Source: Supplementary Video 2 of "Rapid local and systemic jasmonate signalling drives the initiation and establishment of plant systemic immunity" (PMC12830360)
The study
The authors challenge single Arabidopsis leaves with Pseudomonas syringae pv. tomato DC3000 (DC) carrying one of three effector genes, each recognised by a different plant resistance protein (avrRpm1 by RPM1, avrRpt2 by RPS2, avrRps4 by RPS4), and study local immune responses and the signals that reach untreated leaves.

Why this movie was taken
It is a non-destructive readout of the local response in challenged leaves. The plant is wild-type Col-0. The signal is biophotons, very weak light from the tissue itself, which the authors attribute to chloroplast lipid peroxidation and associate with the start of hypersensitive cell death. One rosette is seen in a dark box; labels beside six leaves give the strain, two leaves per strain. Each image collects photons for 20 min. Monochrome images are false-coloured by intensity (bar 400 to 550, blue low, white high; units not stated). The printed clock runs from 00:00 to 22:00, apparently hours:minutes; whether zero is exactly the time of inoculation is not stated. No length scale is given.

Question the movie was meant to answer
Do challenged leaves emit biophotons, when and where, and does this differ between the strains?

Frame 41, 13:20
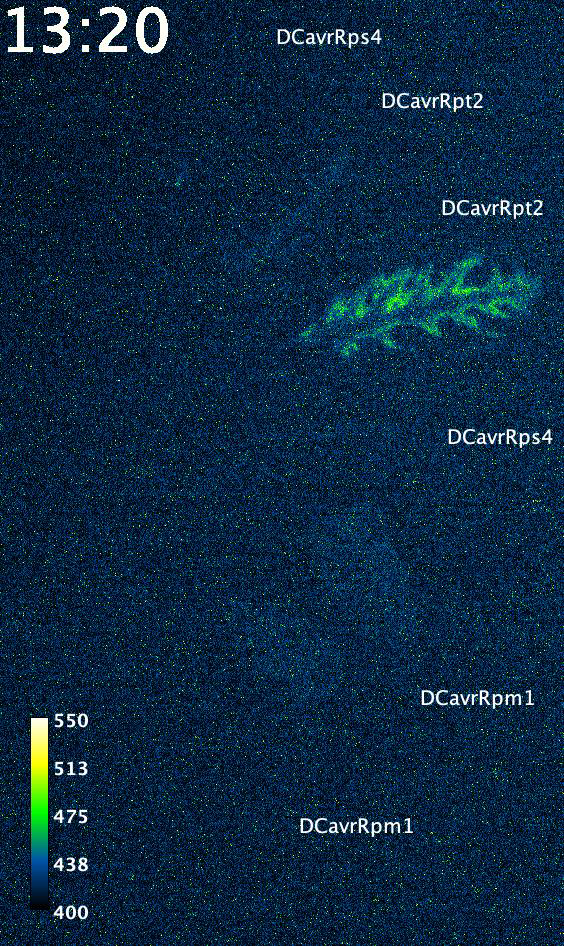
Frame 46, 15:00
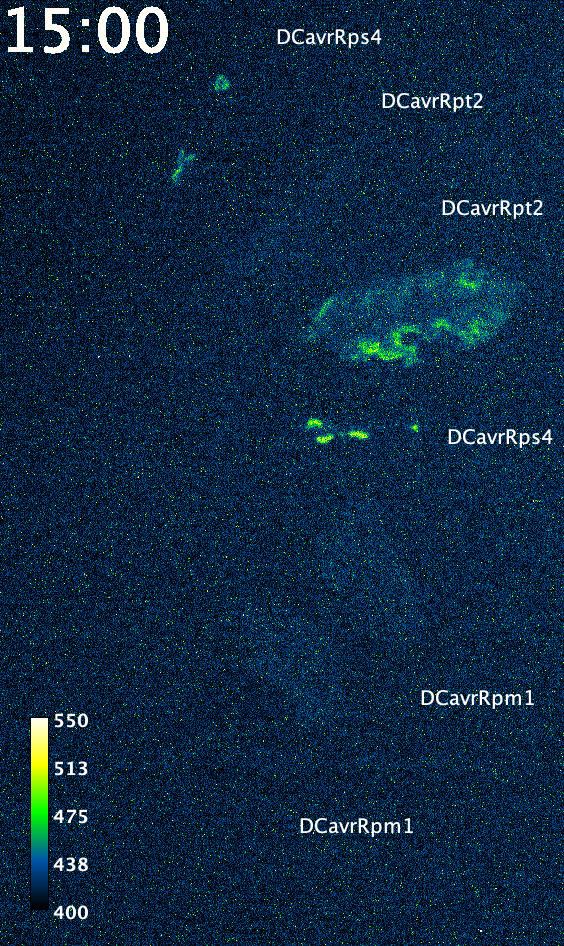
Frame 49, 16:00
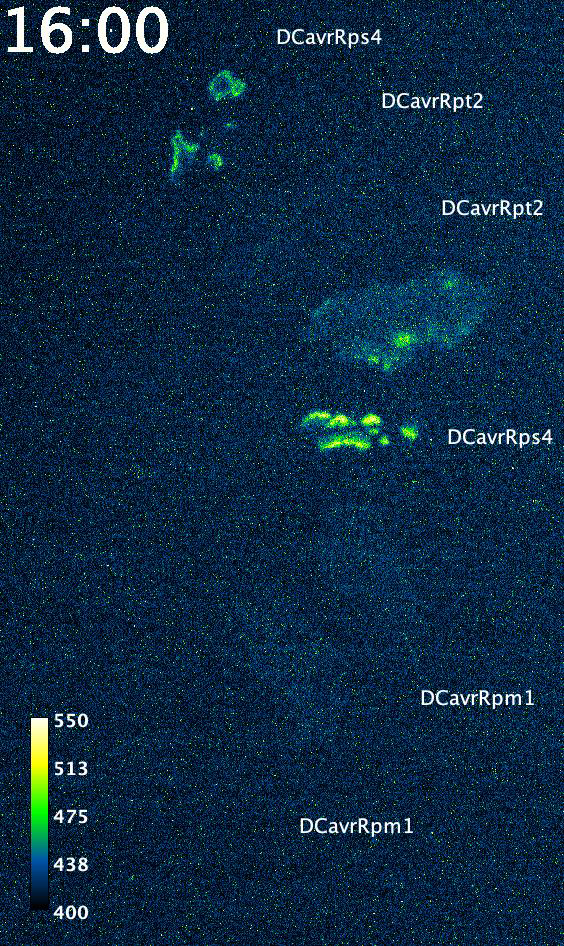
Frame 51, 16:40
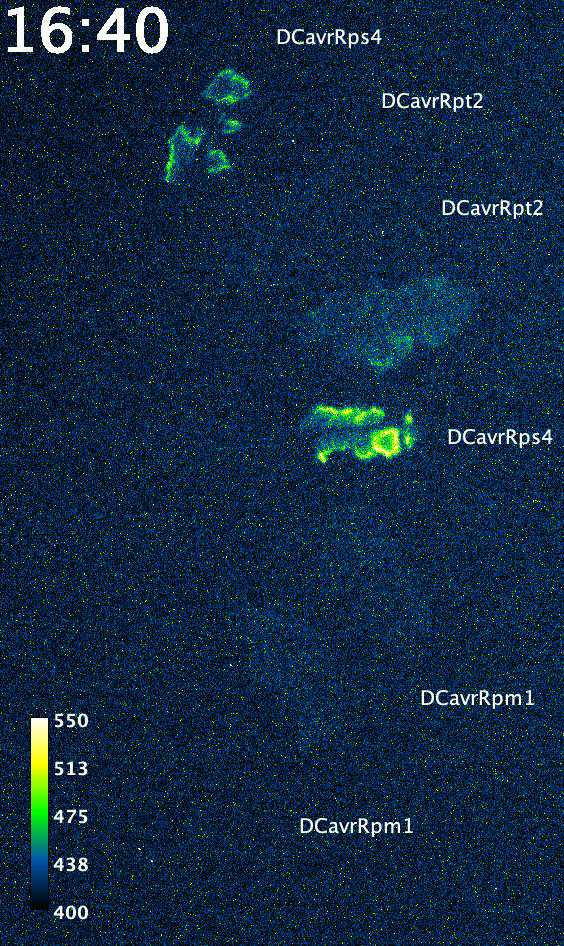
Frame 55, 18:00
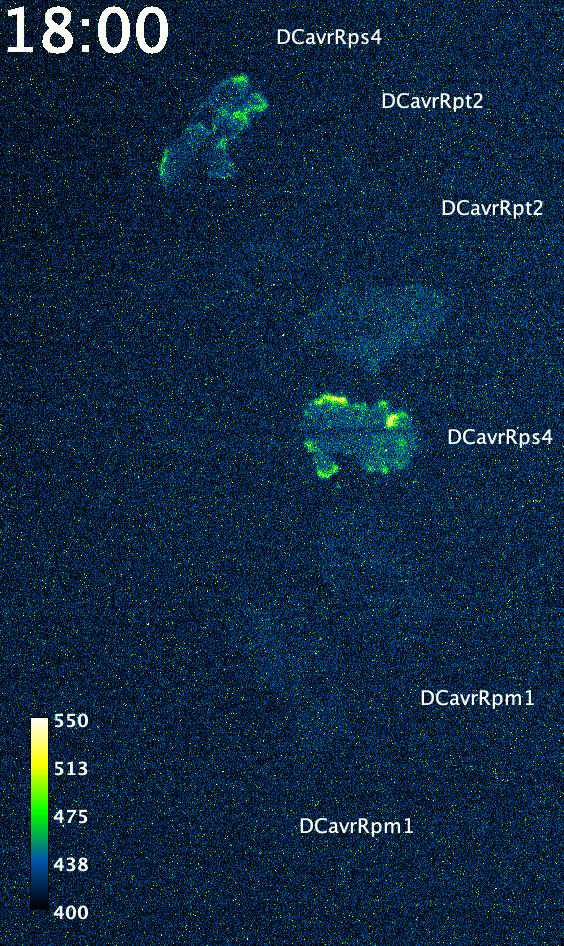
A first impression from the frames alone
Point foci expand into hollow rings, merge on contact and never refire, like a refractory trigger wave of oxidation. Frames: small spots enlarge, their centres dim, and the rims move outward and join (ring at 15:00-16:40, contact near 17:40). Where rims meet, emission lingers and then goes out, and spent centres stay dim. AvrRpm1 islands close inward at 03:20-03:40. Established: brief firing, outward propagation, loss on collision and refractoriness are hallmarks of excitable or bistable waves, and lipid-peroxidation death waves are known in animal cells. Inference: a cell-to-cell oxidative relay may order hypersensitive death within the leaf. A graded bacterial dose with fixed local timing could give rings without communication.

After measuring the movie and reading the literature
Light fronts creep through immune-responding leaves
In both leaves of one plant challenged with the AvrRps4 strain, faint light starts at small spots and spreads outward for hours as bright rims, but the movie cannot show whether cells pass on a death signal or each simply fires on its own schedule.

The tests that would show a cell-to-cell death wave (a barrier, an effector-free strip, an oxidation block, a bacterial map) cannot be run on this movie, and the one model comparison I could run went against a uniform wave. What follows is a confirmed pattern with an unknown cause, in one plant.

When Arabidopsis recognises a bacterial effector, the infiltrated leaf gives off faint light that the authors attribute to chloroplast lipid peroxidation. In the two AvrRps4 leaves this light spreads. All four patches named by the first reader expand, but only one is cleanly followed from spot to hollow ring: it appears at 14:20, dims in the middle and fuses with a second focus. The lower ring is first a filled patch, so its start is not resolved. Drift is not the cause, because fronts on either side of a fixed midrib move in opposite directions.

Of ten tracks, three are clearly constant in speed: part of the ring, the hook, and a front that crosses half of the lower blade in three hours at steady brightness. The others slow, stall or are mixed, and even that part of the ring appears to slow if its bright peak is tracked instead of its edge. Most tissue fires once, but 26 of 532 blocks brighten again. In the upper leaf that matches collapse; several in the lower leaf remain unexplained. Both AvrRpm1 islands shrink and neither closes.

Local slowness in all five leaves varies as in, or more than in, a simulated smooth timing map, and far more than in a simulated uniform trigger wave. AvrRpm1 panels light almost together. Loss on contact and single firing would occur under either model. The straight three-hour front is the best argument for a relay, and my weak proxy for infiltration did not predict arrival in the AvrRps4 leaves. I put graded timing at about 50%, a relay at 38%, diffusion at 10%.

The source paper prints stills with the ring visible in Extended Data Fig. 2C, but I found no description or measurement of spreading. The nearest opened paper, on ferroptotic waves in human cells, established constant speed and tested the cause with gaps and inhibitors. What remains new is the measured spread in two AvrRps4 leaves; the paper's earlier biophoton references were not available to check. The deciding experiment is to infiltrate part of a leaf and ask, with faster imaging, whether a front enters effector-free tissue at unchanged speed.

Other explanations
1. Cell-to-cell relay (trigger wave of oxidation), about 38%. For: 3 of 10 tracks at constant speed, with steady amplitude measured on the longest. Against: CV test, slowing and stalling tracks, peak-based slowing of the ring, AvrRpm1 near-synchrony, arrest inside the blade and two islands never entered. Loss on contact and single firing fit both models and decide nothing.
2. Passive diffusion from early-dying foci, about 10%. For: one ring sector, the ring peak and both lower-ring tracks fit a square-root law better. Against: the three linear tracks.
3. Leaf movement, noise or display artefact, about 2% for the expanding rims. Against: opposite motion about a fixed midrib and amplitude over ten times noise. For, in part: collapse contaminates the upper leaf after about frame 53 and the lower ring nears the display ceiling at frame 50.

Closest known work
Nearest, opened in passages: PMC11639682, ferroptotic trigger waves in human cells, constant 5.5 um/min over at least 5 mm, waves annihilating, tested with gaps and inhibitors. Same: death-linked oxidation spreading from foci. Different: cultured animal cells and causal tests; here a leaf already infiltrated with bacteria, no perturbation, no length scale. Left as new: measured outward spread of biophoton rims in two AvrRps4 leaves of one plant.
PMC12830360 (source, opened): stills only. PMC13440254 (opened in passages): review of ferroptosis propagation, no plant case in the passages returned. PMC13503882 (opened, searched for plant and Arabidopsis, no match). PMC11096502 and PMC6936820 (search abstracts only): ferroptosis-like plant death, no spatial front mentioned. The source's references 20 and 21 on biophotons did not appear in my searches and could already show spreading.

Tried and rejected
Focus-shape exponent: simulated trigger (1.62) and phase (1.79) overlap, so no weight. Area-equivalent ring radius: contaminated by the neighbouring focus. Frame-1 brightness as infiltration map: AUC for fired tissue being darker 0.68, 0.66, 0.62, 0.50, 0.68, beaten by distance from edge, 0.75-0.88. Pixel refire counts: inflated by collapse and front borders. AvrRpt2 column tracks: too branched for a speed. Conversion to mm/h: no scale bar.

